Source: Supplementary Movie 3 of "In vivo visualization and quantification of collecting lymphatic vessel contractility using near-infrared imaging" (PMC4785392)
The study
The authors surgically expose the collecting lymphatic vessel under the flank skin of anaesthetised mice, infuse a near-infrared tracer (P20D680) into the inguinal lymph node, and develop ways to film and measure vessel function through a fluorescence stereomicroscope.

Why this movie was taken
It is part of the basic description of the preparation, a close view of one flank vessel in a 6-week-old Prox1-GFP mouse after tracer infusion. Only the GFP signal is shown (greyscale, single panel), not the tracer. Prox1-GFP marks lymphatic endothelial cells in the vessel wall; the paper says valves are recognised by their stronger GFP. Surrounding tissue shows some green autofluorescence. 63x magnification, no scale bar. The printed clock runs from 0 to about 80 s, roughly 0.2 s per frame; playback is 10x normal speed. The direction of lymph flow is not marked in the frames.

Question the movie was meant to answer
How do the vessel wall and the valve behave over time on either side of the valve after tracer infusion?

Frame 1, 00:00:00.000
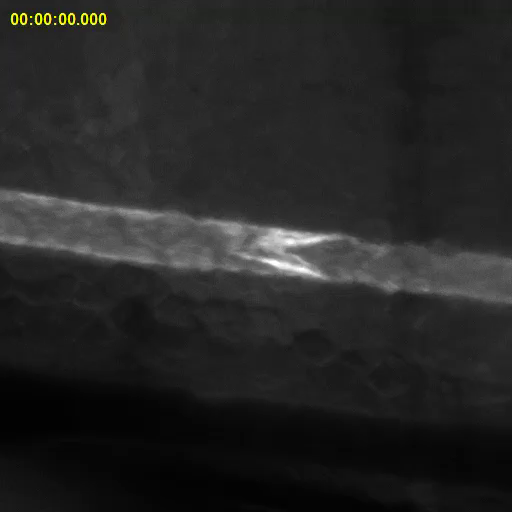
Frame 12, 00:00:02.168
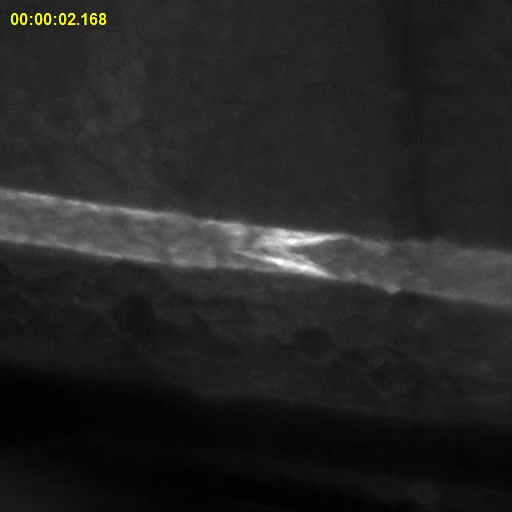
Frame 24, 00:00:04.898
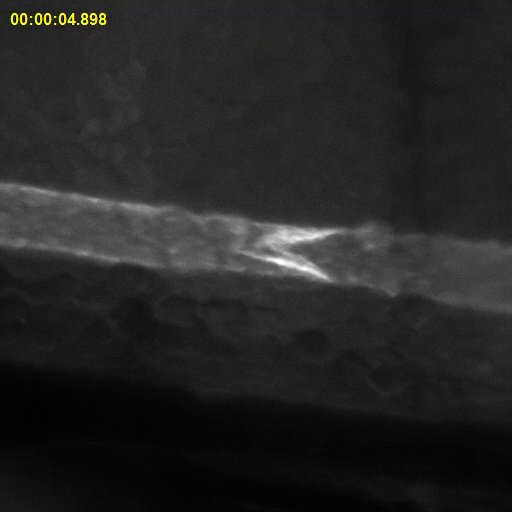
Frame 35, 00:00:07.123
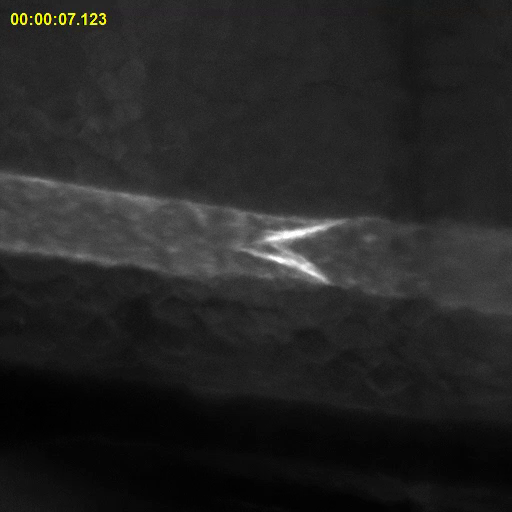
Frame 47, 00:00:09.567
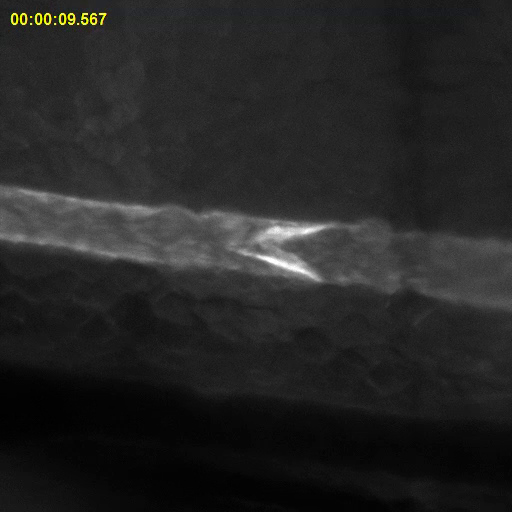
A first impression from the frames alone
The first, large dilation passes without valve closure, yet the next seven all close the valve. Seen: the wall widens on both sides to about 7.4 s, comparable with or larger than later beats, but the leaflets stay apart, and in the kymograph their separation increases. From about 15 s every dilation joins the leaflets in a midline strip. Inference: the wall beat and valve closure can be uncoupled, so dilation alone does not close the valve. Either no adverse pressure difference formed (both sides filled together), or the distended valve needed more back-pressure to close. Established: distension raises the closing pressure of isolated lymphatic valves. This looks like a change of state soon after the load. It is one beat in one vessel.

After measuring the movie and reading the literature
One lymphatic beat leaves the valve open
In one mouse lymphatic vessel, the valve stayed open in one of eight beats, the one in which the segment before it swelled more than the segment after it, but whether that swelling was the cause or the result of the open valve is not known.

A collecting lymphatic pumps by squeezing one segment after another, with valves that shut when pressure downstream exceeds pressure upstream. The cause of the event below is untested: Movie 3 has no tracer and no pressure record, and the simplest width-based test of my reading came out against it.

What is seen. In 1 of 8 beats, the first recorded, the valve does not close; in 7 of 8 it does. The leaflets stay a V in every beat-1 frame inspected, and a midline contact index never rises above 1.24, against 1.73-1.86 in the closures. Drift, focus and repeated frames do not explain it. On the sinus side, taken as downstream, beat 1 is ordinary (84 px; later 79-87). On the other side it is exceptional (96 px; later 68-80), and that side then empties poorly.

What it may mean. Before 7 of 7 closures the downstream side widens faster than the upstream side in 5- and 8-frame windows; in beat 1 the reverse holds in all 12 windows measured. So perhaps no adverse pressure difference formed and the valve was an open conduit, the first reader's first alternative. I put this at 0.45. Three results weaken it. With 12-frame windows only 5 of 7 closures keep the sign. At equal downstream width, beat 2 has as much or more upstream width than beat 1, yet closes. And much of the upstream excess develops while the valve is already open, so it may be a result of non-closure, as in reflux (0.2). Distension raising the closing pressure is established and may contribute (0.2), but beat 1 passes without closing through the widths at which later beats close.

The proposed change of state soon after the load is weak. The clock is not tied to the infusion. In Movie 2, by eye, none of about 12 pre-infusion cycles closes the valve; afterwards 6 of 8 scorable cycles close. The two that do not are one cut by the clip start and one, with a doubtful half-join, after six closures; neither shows upstream overfilling. Movies 10 and 11 also show contractions with an open valve, uncounted. Movie 2 closes about three to seven frames after the widest point; Movie 3 closes before it.

The paper reports activation of the valve by infusion, not skipped closures, in the text read; Figs 1 and 2 do not show one. Open-biased valves and pressure-driven flow are known. What remains is one real skipped closure in one vessel: a new case of a known kind.

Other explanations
1. Distended valve needs more back-pressure (about 0.2, may add to the above). FOR: established in isolated lymphatic valves (stated in the paper of); width just upstream of the valve (x=350) peaks near 85 px in beat 1, against 59-69 px at the 7 closures; in Movie 11 closure appears only some time after a constrictor. AGAINST: beat 1 passes through those same widths without closing, and beat 2 closes at matched widths. By eye, Movie 11 is already narrowed before closures begin, and the drug is a confounder.
2. Reflux through an open valve (about 0.2). FOR: after closure in 7 of 7 later beats the downstream side still widens by 8-17 px; with the valve shut that fluid should come from further downstream (inference). The same pulse meeting an open valve would give the upstream excess. AGAINST: upstream widens faster than downstream (maximum 2.60 v 1.77 px/frame) and the leaflets are not bowed upstream. Timing across the valve is within measurement error and cannot decide.
3. One-way change of state soon after the load (about 0.07). Clock zero is the recording start, not shown to be the infusion; upstream starts narrow (52 px); in Movie 2 one skipped closure follows six closing cycles. FOR: upstream peak does fall over beats 1-4 (95.9, 80.2, 73.7, 68.3).
4. Focus, projection or display artefact (about 0.03). No jump in beat 1; contact of the tips out of the plane cannot be excluded.
Remainder (about 0.05): none of these.

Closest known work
Nearest opened: PMC12658363 (passages). It states that in earlier rat and mouse work the adverse pressure needed to close a lymphatic valve rises 10-20-fold as the vessel distends. Same: open valves can fail to close for mechanical reasons. Differs: isolated vessels, imposed pressures; its own new data are on veins.
PMC4785392 (source, opened): same movie; valve activation by infusion, no skipped closure described.
PMC6650476 (passages): model; valves biased open, favourable gradients add pressure-driven flow. Simulation only.
PMC12148206 (passages): isolated rat vessels; raised inflow pressure promotes antegrade contraction waves. If the upstream pressure was high in beat 1, this predicts an upstream lead, which is not what beat 1 shows.
PMC10915029 (passages): Prox1-GFP valves open under favourable and closed under adverse pressure, matching the two shapes.
The primary valve-gating paper was not found by search.
Left as new: one skipped closure in a living mouse with widths on both sides. No new mechanism is shown.

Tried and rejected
- Greater upstream width as a static predictor of non-closure: came out against; beats 1 and 2 match, beat 2 closes.
- Contraction order: on the downstroke the right side leads by roughly 0.7-2.5 frames in 7 of 7 later beats, and lags by about half a frame in beat 1. Cross-correlation gave inconsistent signs at some positions in beats 5, 7 and 8, and the effect is near the 0.2 s frame step. Not claimed.
- Direction of the filling pulse by cross-correlation: lags hit the search limit in later beats. Not used.
- Leaflet-gap peak picking fails when leaflets merge; replaced by the contact index and frames by eye.
- One-way settling after infusion: not supported by Movie 2.
- Movie 4 is a filmed screen in NIR with no leaflets visible; Movie 1 changes field and channel.
- Movies 10 and 11: every second frame kept, valve near the frame edge, a blank stretch in Movie 10, no cycle count; brief closures could be missed.

